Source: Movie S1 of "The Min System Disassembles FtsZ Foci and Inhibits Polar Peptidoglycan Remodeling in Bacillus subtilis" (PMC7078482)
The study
The authors trap Bacillus subtilis in a microfluidic device with fresh medium flowing through and use time-lapse fluorescence microscopy to measure growth, cell division and the division protein FtsZ, in wild type and in a mutant of the Min system (minD).

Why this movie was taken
It is the wild-type reference for growth and division. Strain DK5133 makes mCherry throughout the cytoplasm (false-coloured red), so red marks the cell bodies; the authors score a division from a local drop in red signal along the channel. The strain also carries mNeongreen-FtsZ, but that channel is not shown here. The channels (1.0 to 1.6 µm wide, 1.0 µm high) confine growth to one dimension, and one field holds several channels, seen as horizontal rows. Cells grow in LB medium at 37°C. 200 frames, one every 2 min, over 400 min; the time after loading at which the movie starts is not stated. 100× objective; no scale bar or clock.

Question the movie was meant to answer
How do wild-type cells grow and divide in the channels over several hours?

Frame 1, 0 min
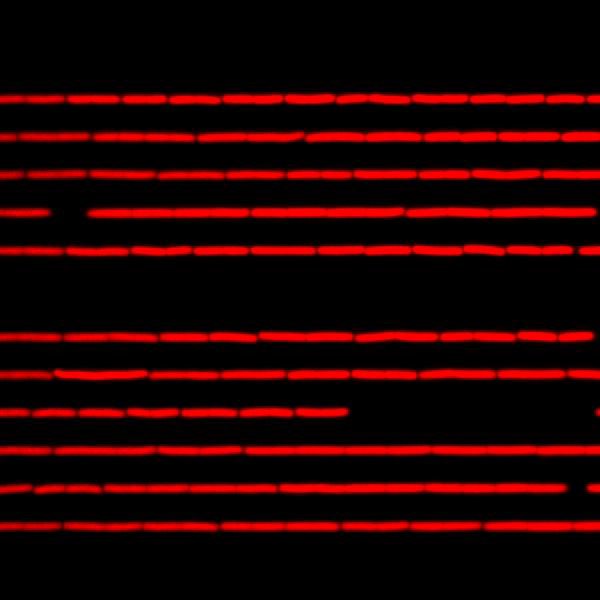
Each *Bacillus subtilis* rod grows by inserting new wall along its sides, then divides near its middle. FtsZ polymerises into a ring there and guides synthesis of a cross-wall, which later splits as autolysins release the daughters. From other work, the Min proteins act at poles and new septa to stop FtsZ from being used there again. Nucleoid occlusion was long thought to block division across the chromosome, but later microfluidic work suggests that Noc instead confines FtsZ to the ring [PMC7858058]. This wild type sets the reference for growth and division timing against which cells lacking MinD can be judged; FtsZ is not shown here but was filmed in the same field in companion Movie S2.

The cells now lie end to end in eleven occupied channels, their cytoplasmic mCherry giving an unbroken signal along each body. Many bodies carry a shallow dip in mCherry partway along, probably a septum forming or already closed between sisters that remain attached, whereas darker gaps mark poles that have come apart. Several long stretches, such as those in the fourth channel, contain more than one faint dip, so they are more likely short chains than single long cells; regularly spaced FtsZ bands in Movie S2 support this. The mix of undivided, dipped and separated bodies suggests an unsynchronised population at many cell-cycle stages. A few channels have empty stretches into which cells could grow or be pushed. One frame cannot show growth rate, and the brightest bodies reach the display ceiling, which may hide shallow dips.

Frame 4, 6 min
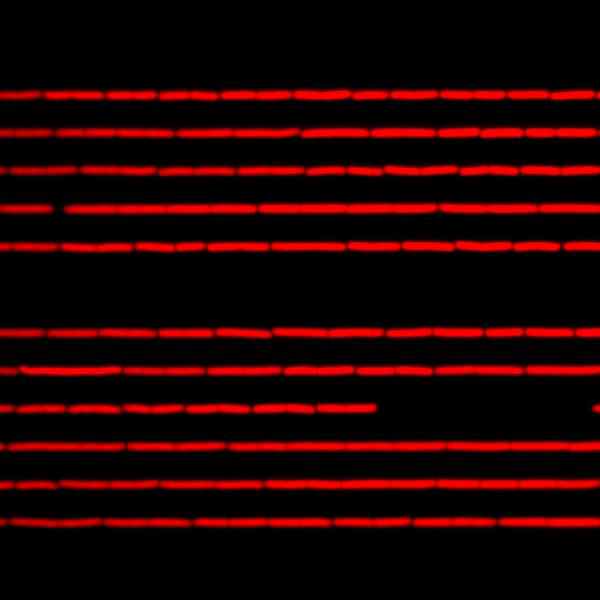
The cells are growing fast in the flowing medium, and because the channel walls hold their width, nearly all of the new wall adds length. In the eighth channel, cells bordering the empty stretch lengthened by roughly 11–16% in 6 min. If growth is exponential, that implies doubling in about 30 min, a rough estimate from one short interval. Each cell pushes its neighbours, so the column's free end advances, and growing columns closed the gap in the tenth channel and narrowed the one in the fourth.

Division progressed alongside growth. In the second and third channels, sister pairs that shared a shallow mCherry dip now show clear breaks between them, and one dip in the fourth channel's chain deepened. Septa were probably already present, with autolysins now splitting the cross-wall and the new poles rounding. In the third channel, fresh dips appeared near the middle of undivided cells, consistent with midcell septation. The long, bright cell in the seventh channel lengthened by only about 9% and shows no clear dip yet.

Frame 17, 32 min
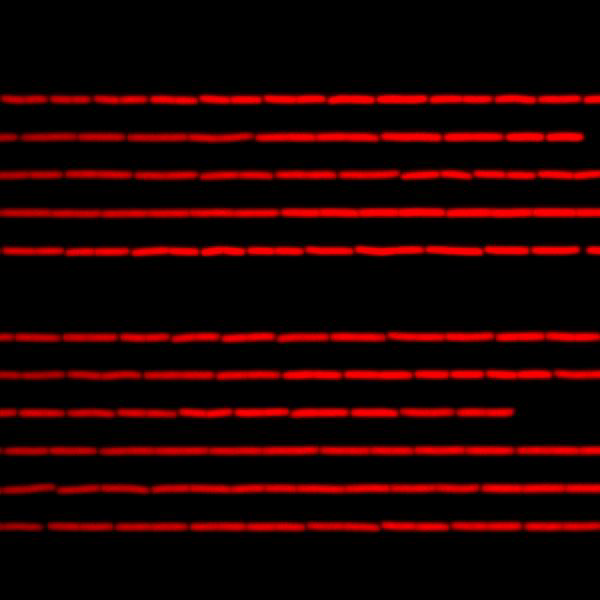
One round of growth and division can now be followed almost completely. The leading cell in the eighth channel showed a midcell mCherry dip by 10 min and a clear break by 20 min, consistent with a completed cross-wall being split by autolysins. Its two nearly equal daughters kept elongating throughout, and by 32 min each is about as long as the mother was at 6 min. Together they nearly doubled the mother's length in 26 min, so the doubling time is about 27 min, which firms up the earlier estimate.

The long chain in the fourth channel lengthened at a similar rate. Its middle dip deepened into a break while new dips appeared within each half, so later septa form before older ones separate. No obvious minicells appear, as expected when Min keeps FtsZ away from poles.

Cells leave as the columns expand, probably by growth pressure and perhaps flow. The long cell in the seventh channel moved out of view without visibly dividing.

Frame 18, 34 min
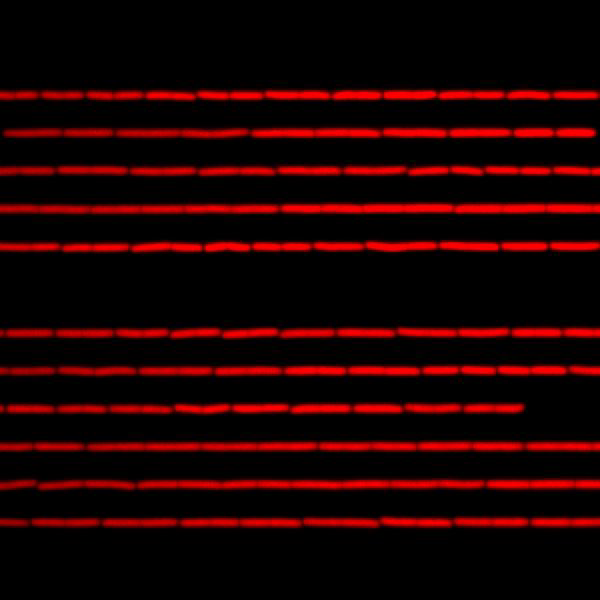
The cells are still elongating at the rate set by their wall synthesis, and each column works like an expanding piston. In the first channel a stretch of about seven cells lengthened by roughly 5% in 2 min, which implies a doubling time near 27 min and matches the leading pair in the eighth channel. Cells near one point in each column barely moved, while those on either side moved away from it, faster with distance. That still point differs between channels, so growth pressure explains this motion better than flow or stage drift.

Sisters also separated further. In the third channel, shallow mCherry dips within neighbouring pairs became clear breaks, and one did likewise in the sixth channel. So fast a change probably marks autolysins splitting septa that were already closed, rather than new septa forming. The fourth channel's cells grew but mostly stayed chained, so separation lags growth by varying amounts.

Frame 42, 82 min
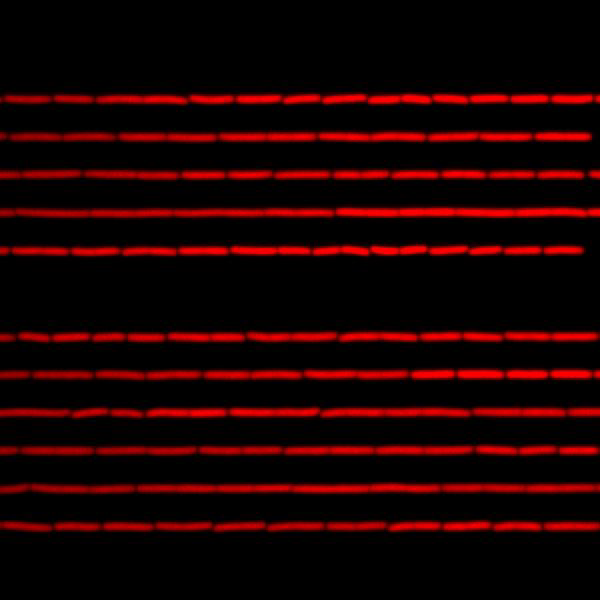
The cells keep growing and dividing at a steady pace, with the surplus leaving the field. In the fourth channel, a stretch between two breaks lengthened about 45% from 34 to 50 min, a doubling time near 30 min, close to earlier estimates. At that rate, biomass should more than triple over 48 min, yet the channels hold similar numbers of similarly sized cells, so division keeps pace with elongation. The fifth channel's longer bodies gave way to mostly short, separated cells, and no obvious minicells appeared.

Gaps opened near the exit side in several channels, including the seventh and eighth at 58 min, then closed as columns advanced. Growth pressure explains the refilling but not the opening, so flow or loose leading cells probably contribute more than I suggested.

The fourth and tenth channels still hold chains with only faint mCherry dips, while neighbours separate readily. Related cells may share low autolysin activity; in other *B. subtilis* work, SigD-dependent autolysin expression varies in this way.

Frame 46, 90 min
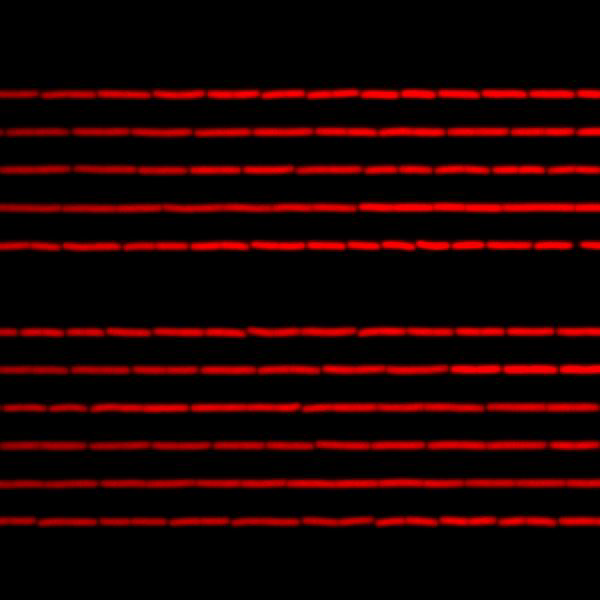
The cells hold their growth rate whether or not sisters have come apart. Over these 8 min the mostly separated cells of the first channel lengthened by about 18%, the fourth channel's chain by about 20%, and the eighth channel's joined groups by 21–23%. These figures imply doubling in roughly 27–34 min. Wall elongation therefore does not wait for autolysins to split the septa, and the chained cells are not growth-arrested.

Division continues at several stages. In the first and third channels, paired bodies with a shallow mCherry dip now show a clear break, probably older septa being split. A new dip also appeared near the middle of an undivided cell in the third channel, whereas sister pairs in the sixth grew about 20% yet stayed joined. No obvious minicells appeared.

Columns still expand from near-stationary points, and their advance refilled the exit gaps in the second and fifth channels. In the fifth, the leading cell then pulled ahead within about 2 min, supporting the idea that loose leading cells open these gaps.

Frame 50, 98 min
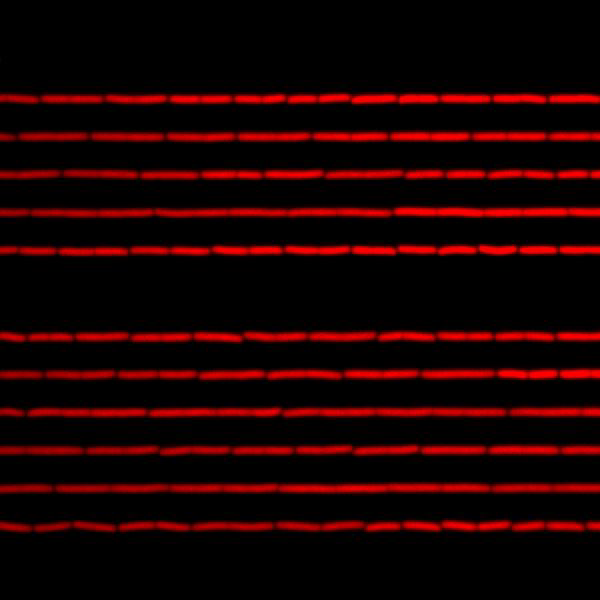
The cells hold their growth rate while several sets of septa reach separation together, most strikingly in the eleventh channel. There, pairs that lay straight with shallow mCherry dips became shorter rods, many tilted into a zigzag along the column. Tilting is informative: sisters can pivot only once autolysins have cut most of their shared wall, and growth pressure in a slightly wider channel probably pushes them askew. Many of that channel's pairs separated within 8 min, perhaps because they descend from recent common ancestors.

The sixth channel's pairs, joined until 90 min, now show clear breaks, so they were delayed rather than blocked. In the seventh, an apparently undivided cell lengthened about 20% and gained a near-central dip, consistent with Min-guided midcell division.

The fourth and eighth channels' chains lengthened about 22% (doubling near 28 min) yet stayed joined. The fifth channel's exit gap nearly closed within 2 min as the column advanced.

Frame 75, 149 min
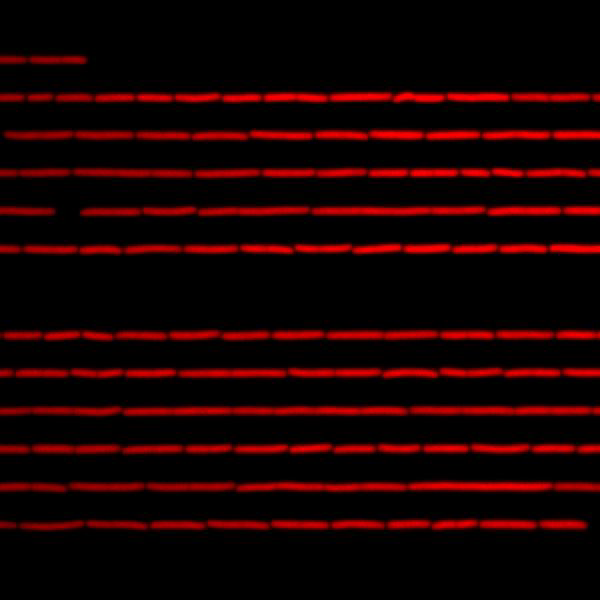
The columns keep growing and shedding cells, and growth is now populating a channel that was empty. Cells first appear at the edge of the empty channel beside the first one by 107 min, and the group advances steadily. Its leading body lengthened nearly 40% from 133 to 149 min (doubling near 34 min) and now shows a midcell dip, probably a new septum.

The eleventh channel lost cells at one end by 115 min and the other by 125 min, then expanded back both ways. Cells therefore leave in both directions, not just through the single exit side I implied. In the fourth channel, leading cells came loose by 141 min, and the following column has since narrowed that gap.

The fourth channel's chain has broken into shorter groups, so separation there was delayed, not blocked; the eighth's remains largely joined. In the tenth, one body lengthened about 60% from 125 to 149 min without a clear dip. In the same field's FtsZ channel (Movie S2) it carries only a weak, shifting focus while its neighbours hold bright rings. It is therefore probably a true filament whose ring fails to mature, rather than a chain with hidden septa, and its elongation continues without division.

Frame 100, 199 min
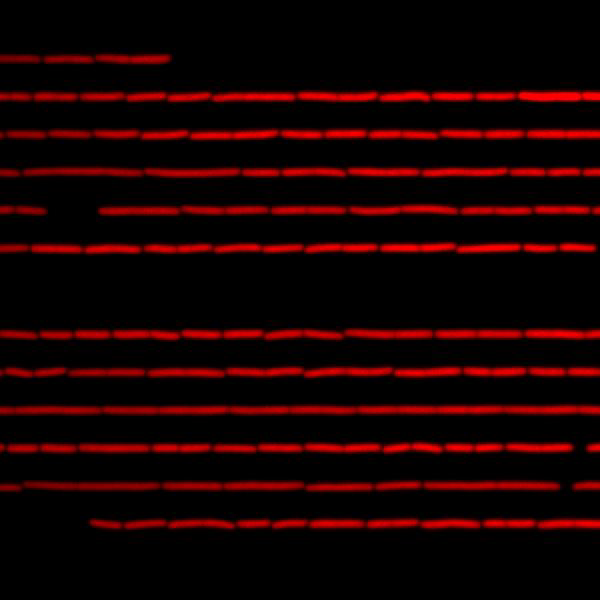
The growth cycle keeps turning, and the newly populated channel beside the first shows one full turn of it. Its leading body's midcell dip had become a break by 157 min. The new leading daughter then roughly doubled in length from 165 to 199 min (doubling near 32 min) and now carries its own near-central dip. It is about a third longer than its mother was at the dipped stage, so septation or separation is less tightly timed than elongation. At 183 min this short group had both ends free, and by 191 min each had advanced by similar amounts, a clear sign of growth pressure. Averaged over the eleven other channels, doubling now takes about 34 min, against about 30 min in the first half hour, so elongation has slowed slightly.

Gaps keep re-forming: the fourth channel's nearly closed by 173 min, had reopened by 183 min, then stayed wide. In the ninth, the leading cell came loose at 197 min and lay beyond a new gap by 199 min, so separated cells at the free end are carried ahead of their column.

The eighth channel remains mostly chained. The tenth's long cell left view before any clear dip appeared. No obvious minicells appeared.

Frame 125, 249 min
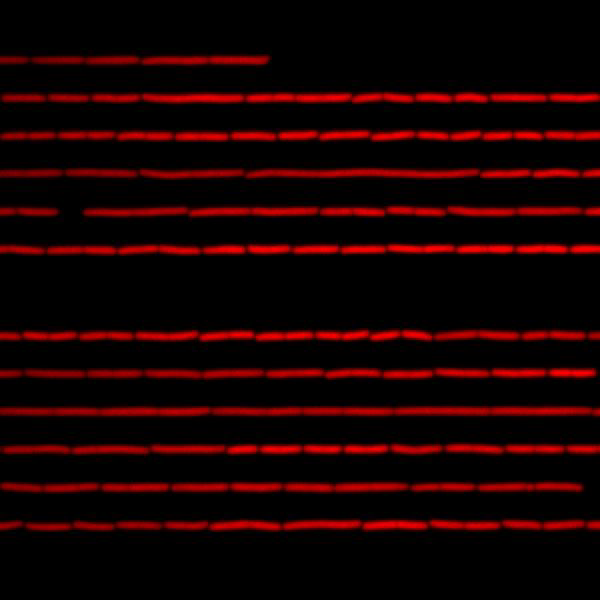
Elongation continues a little more slowly than at first, averaging about 34–35 min per doubling across the established channels, and division becomes visibly imperfect. In the third channel, a tiny mCherry-positive body appears at the junction between two ordinary cells by 225 min. It is set off on both sides by 241 min and gone by 249 min, carried out with the column. It is probably a minicell, so the earlier "no obvious minicells" no longer holds. In the same field's FtsZ channel (Movie S2), its parent carried two FtsZ bands side by side at midcell at 199 min, and FtsZ lingered beside the finished septum. The extra cut therefore fell next to a newly made pole, which argues against a fragment of a lysed cell. That is a site where Min normally clears or silences FtsZ, so one such event suggests that Min works very well but not perfectly.

A few cells away, another body lengthens about 2.5-fold (doubling near 38 min) without a clear break. Movie S2 shows one bright FtsZ band about a third of the way along it and only faint patches elsewhere, so it is probably a filament rather than a chain. The leading daughter beside the first channel roughly tripled in length (doubling near 30 min), yet shows only one clear interruption, at 249 min, again showing that separation timing varies more than growth.

Column growth halved the fourth channel's gap and refilled the eleventh's. The eighth remains mostly chained.

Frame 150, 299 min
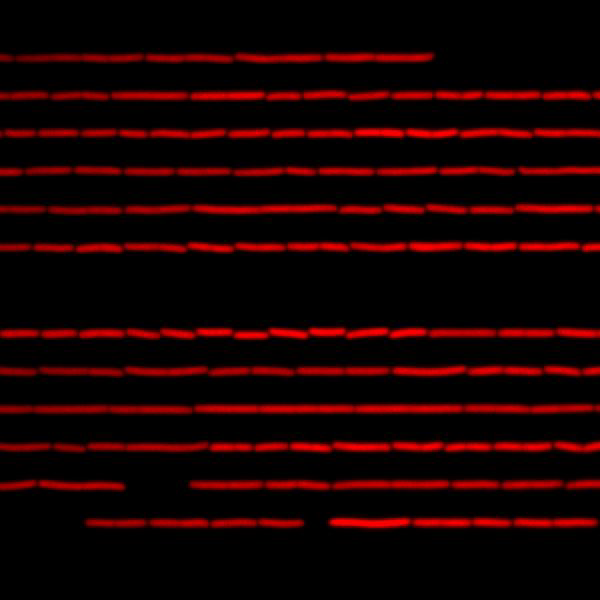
Some cells now die, and their deaths open gaps inside the columns. In the tenth channel a body of ordinary length abruptly brightened and shortened at 277 min, faded by 281 min and was gone at 283 min, with neighbours still on both sides. A sudden loss of turgor that shrinks the cell and concentrates mCherry, followed by lysis, would explain this; in Movie S2 its FtsZ ring dispersed just beforehand. In the eleventh, two sisters that parted by 277 min grew only about 15% in the next 16 min while brightening, and one vanished by 293 min. The other remains bright and has stopped lengthening. In other *B. subtilis* work, prophage endolysin kills a subpopulation in this way [PMC5589764], but the cause here is unknown.

The long body in the third channel can still divide. By 265 min a clear break released roughly its first third, at the site of the FtsZ band seen in Movie S2, so this filament was delayed rather than incapable. The released part lengthened nearly 50% by 291 min without a clear break. In the tenth channel a tiny body appeared beside a new septum at about 249–257 min, probably another minicell; two adjacent FtsZ bands preceded it in Movie S2.

In the channel beside the first, the leading lineage more than tripled in total length (doubling near 29 min) and split by 291 min, whereas the established channels now average about 36 min. The fourth channel's gap closed by 273 min. The eighth stays chained, its persistent break lying near the column's still point.

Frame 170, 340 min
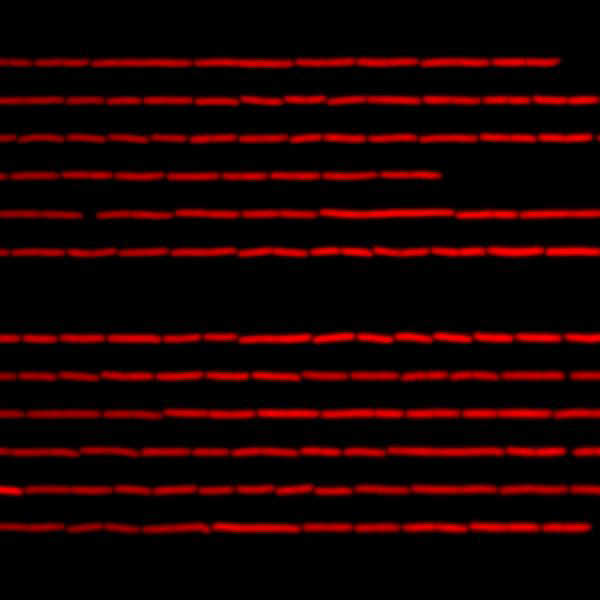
The eighth channel's persistent chain is finally coming apart, so separation there was delayed by hours rather than blocked. A few breaks had deepened by 312 min, more appeared by 320 min, and it now consists of single cells and short groups. FtsZ bands recur along the whole chain in Movie S2, so division itself had continued. Old septa opening within the same half hour suggest a shared rise in autolysin activity, perhaps SigD-linked switching in related cells, though the movie does not report it.

Cell death also continued. The surviving bright sister in the eleventh channel vanished by 310 min, about 17 min after its partner, without regaining a condensed FtsZ ring in Movie S2. That the two fates match suggests inherited damage or a shared trigger. Growth of the neighbours then closed this gap and the tenth channel's.

In the channel beside the first, the leading pair became four similar cells and lengthened about 2.5-fold (doubling near 31 min), while the established channels average about 37 min. A body in the fourth channel lengthened about 45% from 320 to 340 min without a clear break; its single off-centre FtsZ band in Movie S2 marks it as one long cell.

From about 312 min the fifth channel's column began leaving mainly through its opposite end, so its still point moved across most of the field. The third channel shed several cells at 328–330 min. Two more then jumped ahead and by 338 min had slid back against the column, a movement that growth cannot cause and that flow probably drives.

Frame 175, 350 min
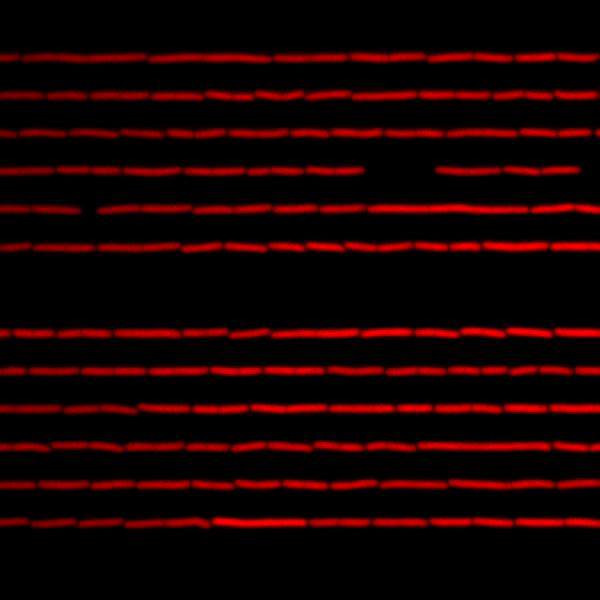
The cells keep growing, at about 37 min per doubling on average, and the third channel shows how its gap forms. Its column was continuous to its free end at 342 min. By 344 min two bodies had slipped apart at already separated junctions, and by 346 min they sat well ahead of the column. That jump is far faster than wall growth, so flow or weak attachment probably moved them, directly supporting loose leading cells as a source of gaps. The detached bodies lengthened about 25% over the interval (doubling near 31 min), and the leading one now has a near-central mCherry dip.

In the channel beside the first, a stretch of cells lengthened about 23%, advancing in both directions, and its two leading cells gained midcell dips, probably new septa.

The fourth channel's long body lengthened about 20% (doubling near 38 min) without a clear break. It is still growing, and in Movie S2 its strongest FtsZ band lies well off centre while fainter bands form elsewhere, as expected for a filament approaching division. The eighth channel stays mostly separated, so its release from chaining has lasted. In the eleventh, a long body has brightened to the display ceiling while its growth slows, and it has no condensed FtsZ ring in Movie S2.

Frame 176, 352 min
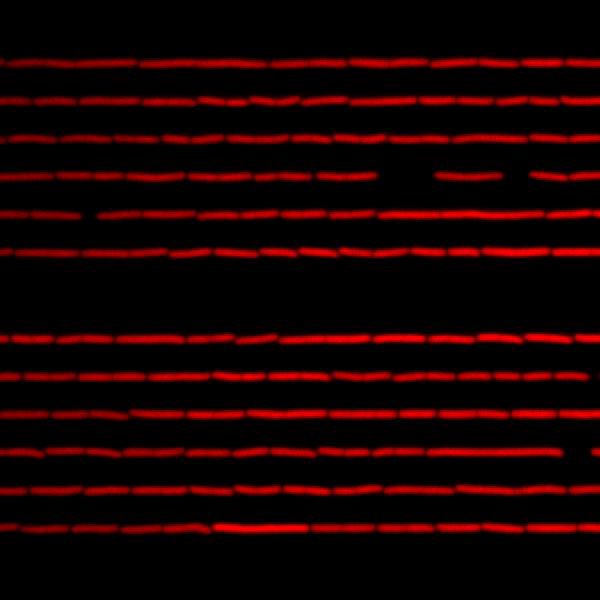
The cells keep elongating while their loose leading members are carried off. In the third channel, the two detached bodies have parted: the nearer one stayed almost in place, while the leading one jumped about 40% of a body length outward. The gap between them rules out pushing from behind. In the ninth channel the leading cell also moved well ahead, and in the seventh a small gap opened at the same end. A shared flow fluctuation is possible, but gaps open at this end of one channel or another about every 3 min, so several within one interval can coincide by chance.

The third channel's leading body now shows a clear break at its midcell dip, with its halves slightly tilted. That septum was therefore probably already closed at 350 min, and autolysins have largely split it.

Several columns lengthened about 3.5–4% (doubling roughly 35–40 min), which matches the slower growth of the preceding hour. The fourth channel's long body grew too, and a faint dip has appeared about 0.4 of the way along it. In Movie S2 an FtsZ band lies at the same place, so this is probably the filament's own septum closing rather than an old one.

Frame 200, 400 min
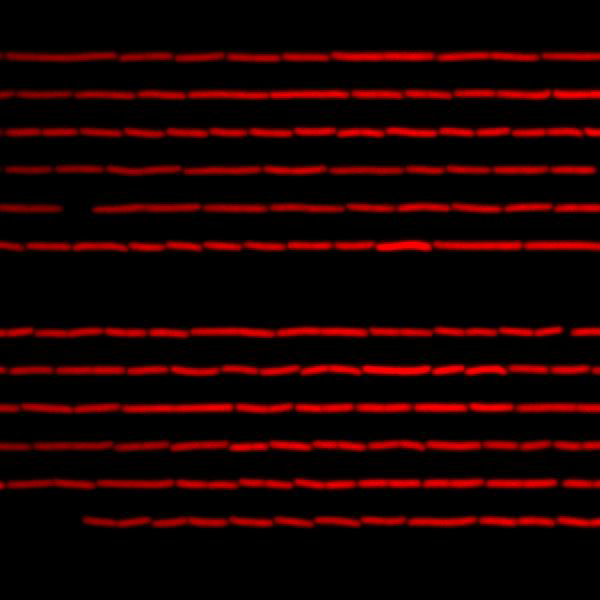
Most cells still grow, at about 37 min per doubling on average, but the eleventh channel loses another cell. Its long, mCherry-bright body lengthened only about 13% from 352 to 376 min and showed no clear break. At 378 min only a faint remnant lay in its place, still flanked by cells. It almost certainly lysed, since leaving intact would require neighbours to go first. It held no condensed FtsZ ring in Movie S2, and it lay next to the sisters that had died earlier in this channel, so the deaths may share a cause. Slow growth dilutes mCherry less, which may explain its brightness. Regrowth closed the gap by 400 min.

The fourth channel's long body divided: its off-centre dip deepened until a clear break parted the two pieces by 364 min, at the site of its FtsZ band. The ninth's long body left before clearly separating. In the fifth channel, two neighbouring bodies elongated together, one by about 60% in 24 min (doubling near 35 min), without a clear break; each holds a single FtsZ ring in Movie S2. An adjacent bright cell grew only about 20%, though overlap could also brighten it. In the tenth, a tiny body was cut off beside a new septum at about 356–362 min, after two adjacent FtsZ bands in Movie S2, probably another minicell.

The third channel lost its detached bodies and refilled by 376 min. The fourth's gap stayed nearly constant while its column expanded away; an obstruction there could explain this.

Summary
Wild-type *B. subtilis* inserts wall along its sides, septates near midcell, then uses autolysins to part the sisters. Channel walls turn nearly all growth into length, so each column expands from a near-stationary point and sheds cells at both ends. Averaged over the eleven columns, doubling lengthened gradually from about 30 min in the first half hour to about 34 min by 149–249 min and 37 min after 300 min. One full cycle was followed from 6 to 32 min: a midcell mCherry dip at 10 min, a break at 20 min, then two daughters each reaching about the mother's length.

Separation was less regular than elongation. The fourth channel's chain had broken up by 149 min, whereas the eighth's stayed mostly joined until it came apart over about 302–340 min. Growth populated an empty channel from about 103 min, and its lineage kept cycling. Exit gaps opened when loose leading cells were carried off, probably by flow, and usually refilled as columns grew. Exceptions were three probable minicells (about 219–243, 249–257 and 356–362 min), several filaments, and four lysing cells (by 283, 293, 310 and 378 min).

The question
Wild-type cells grow steadily along the channel and divide mostly near midcell, giving similar-sized daughters. Division keeps pace with growth: the median body between clear mCherry drops shortened from about 58 to 44 pixels, partly because chains came apart. Growth slowed by about a quarter over 400 min. The companion *minD* movie slows similarly (about 33 to 43 min), so this is not particular to the wild type; the cause, perhaps imaging light or adaptation to the channels, is not shown.

The movie answers the growth part clearly and the division part only partly. Breaks in mCherry report compartment separation well, but faint dips cannot reliably show when a septum closes. FtsZ from the same field (Movie S2) helps: the eighth channel's chain carried repeated bands, whereas long bodies in the third and fourth later split at one off-centre band. Cells leaving the field shorten lineages. The movie alone cannot show what Min contributes.

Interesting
1. Chaining persisted for hours in the eighth channel, then ended over about 40 min while growth and FtsZ ring formation continued. Related cells may inherit low autolysin activity and switch together, perhaps through SigD. I am confident of the delayed separation but unsure of the cause. A SigD-dependent autolysin reporter with a membrane dye, plus *sigD* or *lytF* mutants, would test it.

2. Three tiny bodies were cut off beside new septa, one in the third channel and two in the tenth. In Movie S2 each was preceded by two adjacent FtsZ bands at the parent's midcell, so leftover FtsZ next to a fresh pole, where Min normally acts, may have fired again. Confidence is fairly high that they are minicells, moderate for the mechanism. A DNA stain, labelled MinD and many lineages would test it and give the frequency.

3. Four cells lysed between neighbours, three of them adjacent in the eleventh channel, including two sisters 17 min apart. Those three slowed, brightened and lacked a condensed FtsZ ring first; the tenth channel's cell failed within minutes. Inherited damage or prophage induction could explain the cluster; prophage endolysin kills a subpopulation in other *B. subtilis* work [PMC5589764]. Confidence is high for lysis, low for cause. Propidium iodide, a DNA-damage reporter and prophage-cured strains would help.

